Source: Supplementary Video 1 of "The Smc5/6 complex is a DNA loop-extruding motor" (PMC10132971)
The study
The authors purify the budding yeast (Saccharomyces cerevisiae) Smc5/6 protein complex, an ATPase of the SMC family, and use single-molecule fluorescence imaging to test what it does to DNA. There are no cells in the movie.

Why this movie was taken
It is part of the basic single-molecule assay. One linear 48.5-kbp lambda DNA molecule is tethered by both ends to a passivated glass surface and stained with Sytox Orange. Constant buffer flow perpendicular to the line between the tethers bows the DNA into an arch. Smc5/6 (standard assay: wild-type, 2 nM) and ATP are supplied in the flow. Only DNA is visible; the protein is not shown. Single panel; the colours appear to be a false-colour scale of DNA stain intensity (blue low, red high), though no key is given. Flow direction is not labelled. Typical exposure 100 ms per frame, 30 °C; printed clock runs from 0.0 to 539.2 s. Scale bar 2 µm.

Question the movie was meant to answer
Does the shape of the DNA, or the distribution of its signal, change over time with Smc5/6 and ATP present, and if so how?

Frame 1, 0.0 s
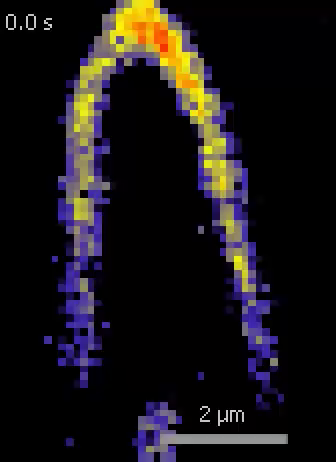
The system is one lambda DNA molecule held at both ends, exposed to Smc5/6 and ATP in flowing buffer. Smc5/6 is a ring-like SMC complex: long Smc5 and Smc6 coiled coils join at a hinge, and their ATPase heads are bridged by the kleisin Nse4, with further Nse subunits attached. Its relatives condensin and cohesin use ATP to reel DNA into loops in similar assays. Here, an extruded loop should gather stain at one place, lengthen along the flow and take slack from the arms; static bridging or clustering could also compact DNA, but without steady directional loop growth.

At present the DNA is a single open arch, with no distinct loop or stem. Its tethers lie about 3 µm apart and the crest about 6 µm downstream, so the visible path, roughly 13 µm, is shorter than the duplex's 16 µm contour, leaving slack that could be reeled in. Sytox Orange signal is weakest near the tethers and strongest around the crest. Drag accumulates toward the anchors, so the DNA there is probably stretched thin, while the low-tension crest stays more coiled. The brightest patch sits slightly off the crest; one frame cannot separate a thermal fluctuation from early protein action. The separate signal between the tethers is probably another DNA molecule.

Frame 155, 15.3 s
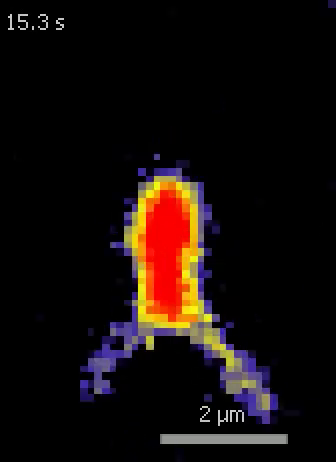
Smc5/6 is very probably extruding a loop. The DNA was still an open arch 3.6 s into the movie, but by 4.5 s a dense nucleus had formed on one shoulder of the crest, and by 8.1 s it had become a flow-aligned stem. That stem is now about 2.3 µm long. Its base has moved upstream toward the tethers while both arms shortened without brightening, so DNA appears to be drawn from both sides, though arm length alone cannot prove two-sided reeling.

The progressive, directional transfer weakens static bridging as the explanation. About 4 µm of path remains outside, so roughly 8 µm has left the arms in under 12 s. That exceeds twice the stem length, as expected if low-tension loop DNA stays coiled; the saturated stem signal cannot confirm its DNA content.

The base's upstream movement has slowed from about 0.4 to 0.2 µm/s, probably because the straightening arms build tension that opposes Smc5/6's weak ATP-driven steps. The advance is also jerky: at 14.4 s the base slipped about 0.4 µm downstream and the stem lengthened, before both reversed within a second.

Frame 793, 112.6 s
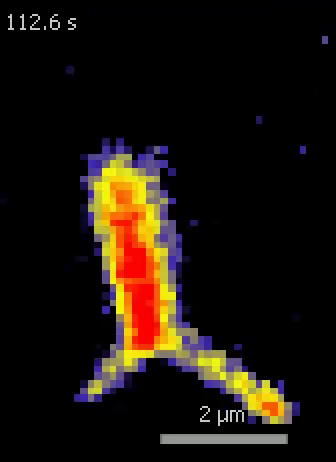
Smc5/6 has probably reeled in most of the slack and stalled, holding a mature loop, but the approach to the stall was not smooth. After nearing its final level at 17-18 s, the loop base fell back about 0.5 µm downstream at 19-22 s, and the arm path rose from about 3.5 to 4.3 µm, before the base returned by 23-24 s. This looks like a partial slip followed by renewed reeling, although a surge in drag on the loop could also stretch the arms. From then on the base stays near one level in every recorded frame, apart from some 34 s (61-95 s) that were not recorded, while shifting sideways both ways. That makes its present offset toward one tether weak evidence for one-sided reeling.

The arms are now shallow and nearly straight, consistent with tension matching the motor's pull; very low forces also stall condensin and cohesin [PMC9089308].

The stem fluctuates from about 1.9 to 3.2 µm, often within a second, as its DNA bunches, bends and extends in the flow, so its present length need not mean new extrusion. After the gap the arms and especially the far tether are brighter and the stem at first dimmer. A shift of focus toward the surface explains this more simply than DNA returning from the loop.

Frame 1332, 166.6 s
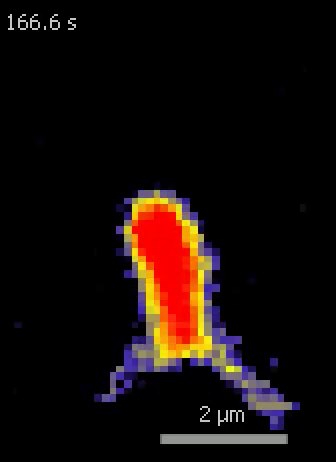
Smc5/6 keeps the mature loop but appears to lose and regain some DNA once. Between about 139 and 144 s the junction moves roughly 0.8 µm downstream and both arms lengthen, taking the summed arm path from about 3.4 to 4.5 µm while the stem stays intact. The junction moves most of the way back within 2 s and is at its earlier level or beyond by 149 s. A partial slip through the complex followed by renewed reeling fits this well, and would mean that the complex was still an active motor near stall. A temporary change in drag stretching the arms could look similar.

Otherwise there is no lasting growth or release over these 54 s. The stem varies between about 2 and 3 µm from one second to the next, swings well to one side at about 130 s and realigns. Its head is generally broader when short, so coiled loop DNA is probably bunching and extending as thermal motion and flow act on it.

The base also wanders by up to about 1 µm between the tethers: as one arm shortens the other lengthens, through elastic fluctuation or DNA passing through the complex. The arms fade after a brief defocused moment at 118.0 s, so their dimming is better explained by focus than by uptake.

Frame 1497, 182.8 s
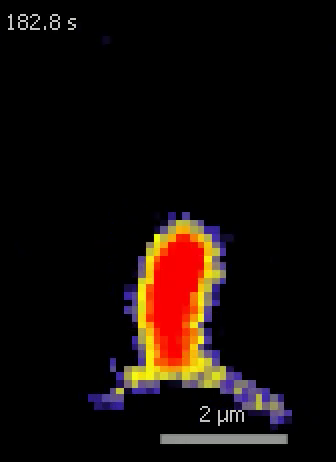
Smc5/6 probably still holds the loop near stall, while the junction moves both across and along the flow. It shifted about 0.5 µm toward the far tether by 167.5-168.4 s, then drifted back by nearly 1 µm to lie closer to the near tether at 178.3 s. Along the flow it moved less: at 174.7 s the base jumped about 0.3 µm downstream with a long stem, then moved back upstream over the next 8 s by about 0.6 µm.

The summed arm path rose to roughly 3.6 µm, then fell to about 3.2 µm, close to the tether separation. One arm was brighter as well as longer at the peak, so a small slip of DNA out of the loop followed by renewed reeling is possible. Slack moving elastically within low-tension arms, or a focus change, could do the same. The nearly straight arms now leave little slack to take.

The stem shortened to about 2 µm in single frames at 170.2, 173.8 and 179.2 s and recovered within a second each time. That is too fast and too poorly matched by the arms for DNA entering and leaving, so coils are probably rearranging inside a retained loop. Overall, the loop behaves as a flexible but stable structure, with no clear release.

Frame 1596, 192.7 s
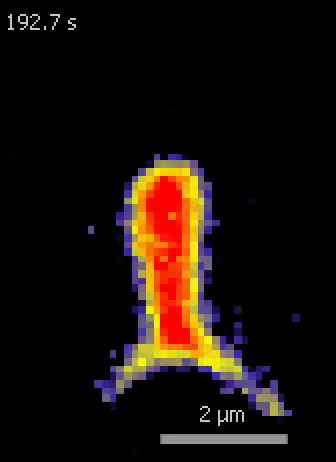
Smc5/6 still appears to hold the loop, whose DNA is coiling and uncoiling more than it is exchanging with the arms. The stem shot out to about 3.3 µm at 183.7 s, was back near 2.3 µm by 185.5 s, and contracted again into a broad, dense bundle about 2.2 µm long at 190.0 s. Less than a second later it reached about 3.1 µm, shortened to about 2.6 µm, and was again about 3.1 µm at 192.7 s. Extrusion cannot readily explain such bursts: doubling back along the added stem would need nearly 2 µm of DNA, yet the arms showed no comparable shortening. Drag probably pulled out coils already inside the loop. The slimmer, less uniformly saturated stem supports this, as similar DNA is spread over more length.

The junction moved downstream by about 0.4 µm at 188.2 s, partly returned, and ended roughly 0.2-0.3 µm downstream of its 182.8 s level. The arms are now steeper and brighter, so slight slippage out of the loop is possible, but focus or elastic arm fluctuation could explain it too. No lasting growth or release is established.

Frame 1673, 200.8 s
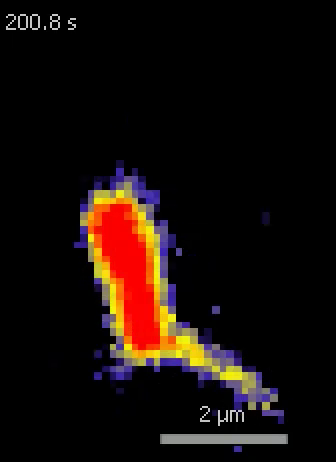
Smc5/6 still appears to hold the loop, with no clear net extrusion or release. The stem shortened from about 3.1 to 2.3 µm by 198–199 s, leaning and realigning on the way, then stretched to about 2.7 µm and leaned again within 2 s. Its short form was broad and densely stained, as expected if retained DNA was coiling up before drag pulled it out again.

The junction moved roughly 0.2 µm upstream by 195.4 s, then largely returned. This weakens the idea that its downstream position at 192.7 s marked lasting slippage.

The junction also drifted irregularly, by about 0.5 µm, toward one tether. The arm on that side is now a short, faint stub while the other is longer and fairly bright, leaving their summed path near 3 µm. Smc5/6 might have taken DNA from the near side and let some slip out on the far side, but elastic redistribution of tension fits too. Focus could explain part of the near arm's fading.

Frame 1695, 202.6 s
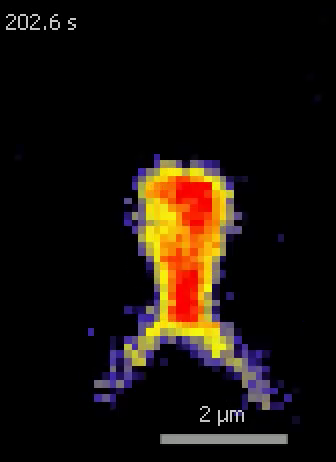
Smc5/6 still appears to hold the loop, but the loop DNA has opened out downstream. At 201.7 s the stem was still compact and saturated, only swinging back into line with the flow. By 202.6 s its outer half had widened to about 1.3 µm, with a dimmer interior beside a dense patch at the head, above a narrow, saturated neck. The two sides of the loop have probably bowed apart, spreading DNA that had been bundled; this favours a loop over a solid cluster, although loose coils could look similar. Defocus alone should not spare the neck.

The junction returned to midway between the tethers, leaving the arms nearly equal. This reversal weakens the idea of lasting uptake from the near side and favours elastic redistribution. The junction also moved about 0.4 µm downstream in under a second, and the summed path rose to roughly 3.6 µm. Slight slippage from the loop could contribute, but similar excursions have reversed before and the stem remains about 2.5 µm long.

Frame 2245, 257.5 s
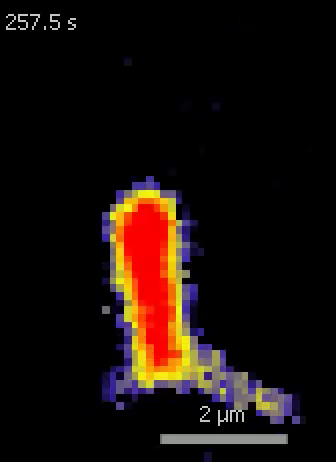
Smc5/6 appears to have kept the loop without lasting growth or loss. The junction's downstream excursion at 202.6 s was gone within about a second, so any slippage was not lasting. Since then it has stayed within about 0.3 µm of one level along the flow in most frames, and the summed arm path is about 3.1-3.3 µm, near the tether separation, so little slack remains to reel in.

The loop DNA re-bundled by 203.5 s, so its opening was transient. The stem has since leaned, realigned and varied between about 2.2 and 3.4 µm, again without steady growth. Successive lengths a second apart hardly resemble one another, as expected for coils fluctuating in the flow rather than for DNA being steadily reeled in.

The stem and both arms looked dimmer between about 220 and 252 s, then recovered at once after a blurred moment at 253.0 s. This is best explained by focus, not by DNA leaving or entering the loop.

The junction lies slightly toward one tether for much of this time but repeatedly comes back to about midway, as at 236 and 240-243 s. The faint near arm therefore cannot prove one-sided uptake.

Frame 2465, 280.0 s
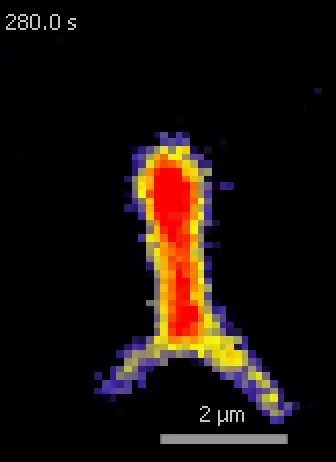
Smc5/6 appears to retain the loop. The junction stayed almost level until about 269 s, then shifted back and forth along the flow and is now roughly 0.5 µm further downstream than at 257.5 s. The arms are steeper and brighter, with their summed path near 3.4-3.5 µm, so a little DNA may have slipped out; elastic relaxation or focus could look similar. The junction has also returned to midway between the tethers, which argues against lasting one-sided uptake.

The loop DNA rearranged much more. Its outer half broadened at 269.2 s, the stem stretched to about 3.2 µm by 272.8 s, then it collapsed into a broad, saturated bundle near 2 µm at 275.5-276.4 s and is back to about 3.1 µm. Releasing and recapturing that length would exchange over 2 µm of DNA, yet the arms showed no matching surge, so retained DNA probably coiled up and was drawn out again by flow.

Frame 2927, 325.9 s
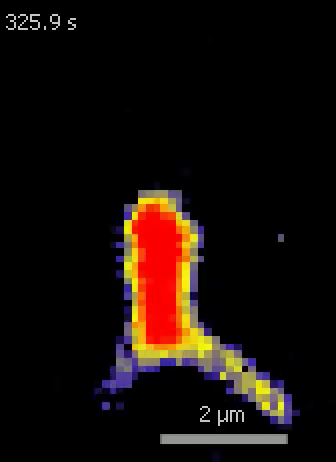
Smc5/6 appears to hold the loop without lasting growth or release. The clearest change is sideways: by 286-294 s the junction had moved slightly past midway toward the far tether, then over about 30 s it drifted back by roughly 0.7 µm and now lies closer to the near tether, leaving that arm short and faint. The summed arm path stayed near 3.2-3.5 µm throughout. DNA slipping through the complex on one side while being reeled in on the other would produce such a slow drift. Elastic rebalancing is a less easy explanation, because arms this short should relax within a second.

Along the flow the junction flickers by 0.2-0.5 µm between neighbouring moments, but its average level shifts by little more than 0.1 µm, so neither creeping uptake nor sudden slippage is established. The downstream position at 280.0 s, for example, was gone by 281.8 s.

The stem keeps varying between about 2.2 and 3.1 µm, bending at 310.6 s and re-bundling to about 2.4 µm at the end. Its length does not follow the arm path, which again favours coils rearranging within retained DNA over exchange with the arms.

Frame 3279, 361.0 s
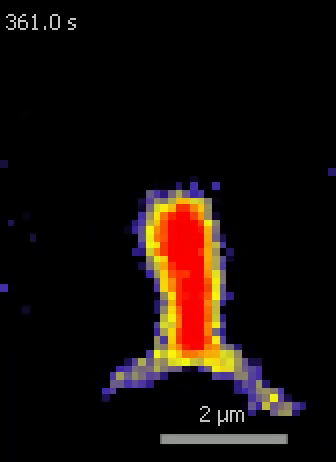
Smc5/6 still appears to hold the loop near stall, with no net growth or release over these 35 s. The junction stays within about 0.25 µm of the same level along the flow and the summed arm path remains roughly 3.3 µm. The stem ends near its starting length of about 2.5 µm, after varying between about 2.1 and 3.0 µm from second to second. Its head broadens, leans and realigns, as expected for retained coils rearranging in flow.

The junction moves sideways more than along the flow. It visits the middle of the span at 331-336 s, returns toward the near tether for about 15 s, and then moves back to midway in the last 8 s, so that the short, faint arm lengthens while the other shortens. This repeated reversal weakens lasting one-sided uptake. Slip on one side matched by reeling on the other could produce it, as could changing tension in the arms. Both arms brighten around 344–349 s, then fade without a matching change in loop size, so focus or stain fluctuation may explain it.

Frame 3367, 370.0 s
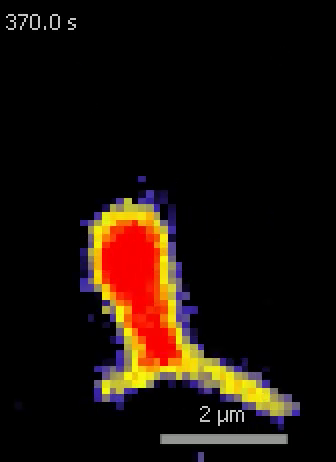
Smc5/6 still appears to hold the loop, with no net growth or release, while the loop DNA goes through two rapid rounds of bunching and stretching. The stem shortens to about 2.4 µm by 363.7 s, reaches about 3.1 µm at 365.5 s, contracts into a broad, dense bundle near 2.3 µm at 367.3 s, extends again, and is back to about 2.6 µm, now leaning. Such quick reversals favour retained coils being pulled out by flow and recoiling over extrusion.

At 368.2 s the outer half dims sharply without much widening, while the neck stays dense. The loop tip probably lifted partly out of focus, or its DNA spread or moved during exposure; recovery by 370.0 s argues against DNA loss. The summed arm path briefly rises to about 3.6 µm, then falls to about 3.2 µm, so any slippage did not last.

The junction has shifted about 0.5 µm toward the tether it favoured earlier, undoing its recent centring. The far arm lengthens as the near one shortens, again consistent with elastic rebalancing or matched slip and reeling.

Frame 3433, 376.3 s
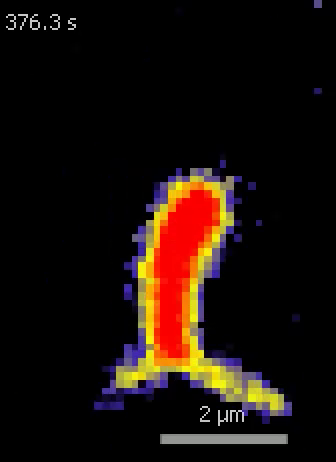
Smc5/6 still appears to hold the loop near stall, with no net growth or release. The junction stays within about 0.15 µm of one level along the flow, and the summed arm path starts and ends near 3.1–3.2 µm.

The retained DNA, by contrast, swings as a flexible bundle. It leans toward the near tether until 373.6 s, straightens by 374.5 s, and by 376.3 s its outer half bends the other way while the neck stays aligned. The taut arms probably restrain the neck, leaving the free end open to thermal motion and small flow fluctuations. A brief dim waist at 373.6 s suggests that coils were redistributing between head and neck.

In the last second the stem slims and lengthens from about 2.6 to 3.0 µm without matching arm shortening, again favouring uncoiling over new extrusion. The junction moves roughly 0.4 µm back toward the middle by 375.4 s, mostly keeping that position, so its latest offset also fails to show lasting one-sided uptake.

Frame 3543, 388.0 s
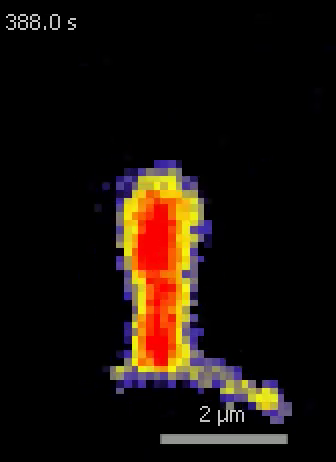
Smc5/6 still appears to hold the loop near stall, and its DNA keeps bunching and stretching without clear net extrusion or release. The stem bent back from one side to the other by 378.1 s and shortened to about 2.5 µm, lengthened to about 3 µm at 379.0 s, and reached its shortest, about 2.2 µm, at 382.6 s, with a dim waist appearing on the way. It stretched to about 2.8 µm within the next second, re-bundled to 2.5 µm at 386.2 s and then reached about 3.2 µm by 388.0 s. The last stretch left it less uniformly saturated, as expected if much the same DNA is spread over more length.

The junction moved slightly downstream by 381.7 s, then about 0.35 µm upstream by 386.2 s, while the summed arm path stayed near 3.2–3.3 µm. In the last seconds it also shifted toward the near tether. The near arm is now a faint stub, but the junction has shifted too little to account for its loss. Its thin, tensed DNA has probably dropped below detection or focus, so this is not good evidence of uptake.

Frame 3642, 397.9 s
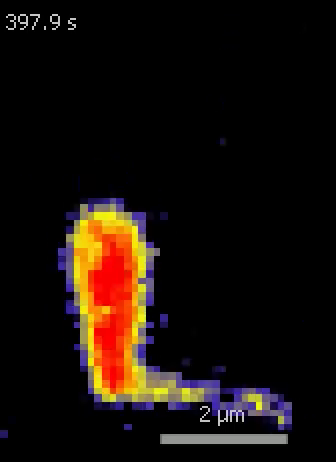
Smc5/6 still appears to hold the loop, but the junction slides steadily along the DNA span toward the nearer tether, by about 0.6 µm in 10 s, and now lies within roughly half a micrometre of that anchor. It also moves roughly 0.4 µm upstream, mostly between 394.3 and 396.1 s. The far arm lengthens from about 2.1 to 2.5 µm, while the near arm shortens until it is hidden beside the stem base.

Smc5/6 has probably taken up near-side DNA while some slipped out on the far side, or the whole complex has slid along the DNA. At rest the two arms should carry similar tension, so a nearly absent near arm beside a long, straight far arm implies that little DNA is left on the near side. Elastic rebalancing should also be faster than this sustained, one-way movement. Sticking of the junction to the surface near the anchor cannot be excluded. The summed path falls slightly, toward the tether separation.

The stem varies between about 2.6 and 3.2 µm and ends near 3 µm, with a dimmer, looser head, so its DNA is still rearranging without clear net growth.

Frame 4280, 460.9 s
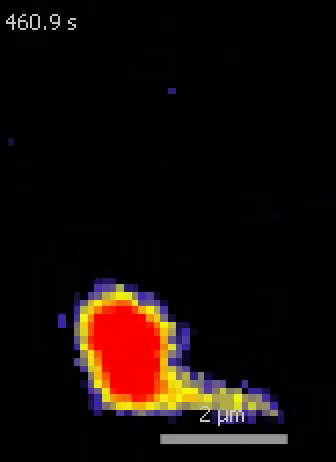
Smc5/6 appears to retain the loop, but the junction reaches the near anchor and the loop becomes more compact. From about 399 to 436 s the junction sits within roughly 0.3 µm of the near tether and on the line between the anchors, so almost no near arm is left to see and one long arm, about 2.9 µm, spans the gap. The near-side DNA has probably passed into the loop or across the complex, although temporary sticking at the anchor would look similar. From about 436 s the junction moves roughly 0.4-0.5 µm back toward the middle, so it is neither trapped there nor taking up DNA irreversibly from that side.

Meanwhile the stem shrinks from about 3 µm to an almost round bundle of 1.6-2 µm at 415-428 s, recovers only to 2.0-2.5 µm by 440-458 s and is now near 1.8 µm. The arm path does not grow to match, so large-scale release is unlikely. At 416-421 s the far arm thickens, brightens and bulges slightly downstream, as a slacker arm would. A lower flow would explain together the short, rounded loop, the relaxed arm and the junction on the tether line, since less drag would leave the same DNA more coiled. Flow is not reported here, so tighter compaction of the loop by more Smc5/6 remains possible.

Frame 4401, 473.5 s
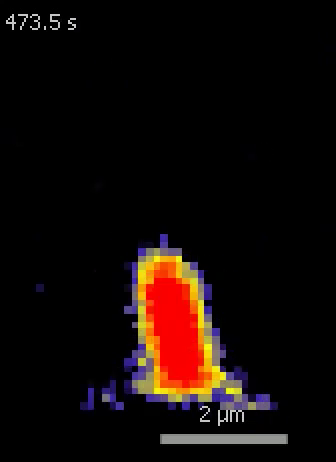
Smc5/6 still appears to hold the loop, while the junction moves back to midway between the tethers, about 0.8 µm in 12.6 s and mostly in the last 5 s. As the far arm shortens from roughly 2.3 to 1.4 µm, a faint, broken trace of the near arm reappears beside the retreating stem, ending about 3 µm from the far tether. The near side therefore stayed anchored throughout, and the junction was not permanently stuck to it.

The junction stays close to the line between the tethers and the summed path is again near 3.0-3.2 µm. Reeling on the far side matched by slip on the near side fits this return best, because it restores DNA to an arm that had almost vanished. Freeing of a junction that had stuck near the anchor is the main alternative. Lasting one-sided uptake does not fit.

The stem varies between about 1.6 and 2.6 µm, leaning and re-bundling, and is now about 2.3 µm. It never regains the 3 µm lengths common before 398 s, so the loop remains more coiled than earlier, probably because it is less strongly stretched. No clear net extrusion or release is seen.

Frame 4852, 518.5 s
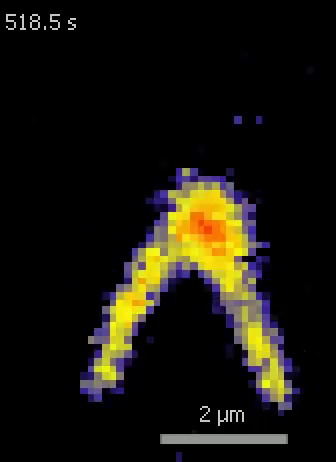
Smc5/6 has lost its grip on most of the loop DNA, the first clear release in the movie, and it happens within about two seconds. The junction and loop are still intact at 516.7 s. By 517.6 s the stem has opened into a low, thick, densely stained arch, and by 518.5 s two long, bright arms meet at a crest about 3.5 µm downstream. The summed arm path has jumped from near 3.3 µm to roughly 6 µm, far beyond earlier fluctuations. Both ends remain anchored about 3 µm apart, so the DNA was not cut and the structure was not a permanent aggregate.

Such an all-at-once opening fits dissociation of the complex, or loss of its grip, better than gradual reverse stepping. The path is still only about half its initial 12-13 µm, with a dense patch at the crest: a small retained loop, or freed coils that drag has not stretched. Slower flow could limit extension, but cannot open a held stem.

Beforehand the stem stayed short, about 1.6-2.5 µm, the junction drifted toward the far tether until about 508 s, and it moved some 0.3-0.4 µm downstream in the last 20 s as the arms brightened, perhaps early slippage. The whole-molecule dimming at 479.8-480.7 s was a focus lapse and recovered at once.

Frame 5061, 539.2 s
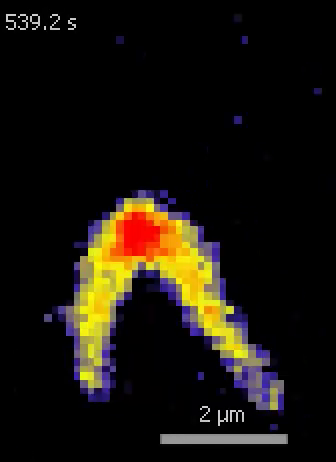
Smc5/6 does not rebuild a stable loop in the last 21 s of the movie. The DNA stays an open arch between the same anchors, with no stem, its crest about 2.7-3.5 µm downstream and its path roughly 6 µm.

The dense patch moves from shoulder to shoulder, briefly appears at a second site on one arm at 532.0 s, and shrinks greatly at 535.6 s before a broad one returns. A small retained loop, which I considered at 518.5 s, therefore looks less likely than freed coils shifting along low-tension DNA, although short-lived or small loops remain possible. The last patch could be a new nucleus, but a similar one at 529.3 s did not grow into a stem.

The path has not recovered its initial 12-13 µm, but the stain signal per length is more than double that of the first arch, so the total is at least as great. The whole molecule is therefore probably present in the arch and simply less stretched. Weaker flow explains this most simply, because the loop itself was already shorter and rounder for about 100 s before it opened. Residual bridging by Smc5/6 is also possible.

Overall, compaction was directional, long-lived and largely reversible.

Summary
Smc5/6 is a ring-like ATPase whose relatives condensin and cohesin reel DNA into loops. Here one lambda DNA, anchored about 3 µm apart, starts as an open arch with a visible path of 12–13 µm (0.0 s). A dense nucleus appears by 4.5 s and becomes a flow-aligned stem by 8.1 s. The stem is about 2.3 µm long by 15.3 s as both arms shorten. The junction slows and nearly stops by about 37 s, probably because tension in the straightening arms balances a weak motor. Smc5/6 then apparently holds the loop until 516.7 s, apart from about 34 s that were not recorded. Brief retreats of the junction at 19–22 and 139–145 s, each soon reversed, suggest slip and renewed reeling. The stem fluctuates between about 2 and 3.3 µm from second to second until about 398 s. It is then shorter and rounder, mostly 1.6–2.5 µm, while the junction visits the near anchor (399–436 s) and returns to midway by 473.5 s. Between 516.7 and 518.5 s the stem opens into an arch with both anchors intact. No stable loop re-forms by 539.2 s, when the path is still only about 6 µm.

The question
Yes: both DNA shape and signal distribution change. The open arch at 0.0 s becomes a dense, flow-aligned stem on short arms by 8.1–15.3 s, persists (192.7, 325.9, 388.0 s), then opens within about two seconds after 516.7 s. The movie answers this descriptive question clearly. It answers the mechanism only partly: progressive transfer of arm DNA into one growing structure, its opening at 202.6 s and its sudden complete loss strongly suggest loop extrusion over static clustering. In another recording from the same study, labelled Smc5/6 sits at the base of such a stem, which supports this reading. With protein invisible here, no ATP-free or protein-free control in this movie, and a saturated stem, one molecule cannot prove ATP dependence, complex number or one- versus two-sided reeling. A review of other work reports that Smc5/6 dimers reel from both sides [PMC13167486].

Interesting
1. The junction wanders between the tethers while summed arm path usually stays near 3–3.6 µm, reaching the near anchor at 399–436 s and returning by 473.5 s. Fast shifts can be elastic, but displacements lasting tens of seconds probably need DNA to slip on one side while being reeled on the other, unless the junction stuck to the surface. I am moderately sure. Fluorescent DNA landmarks and unsaturated imaging would distinguish these.

2. The loop outlasts visible extrusion by about 480 s, then lets go all at once, suggesting a strong grip that fails abruptly (moderately sure). Holding could need continued ATP hydrolysis or protein replacement. Removing ATP or free protein after loop formation, with labelled Smc5/6, would test this.

3. The loop becomes shorter and rounder from about 400 s, and after release the arch recovers only about half its initial path, with thick, bright arms. One cause, weaker flow, could explain both, since the stain signal suggests no DNA is missing. Residual bridging by Smc5/6 is possible. I am confident of the shortening but not its cause. Flow-tracking beads, a high-salt wash and labelled protein would help.

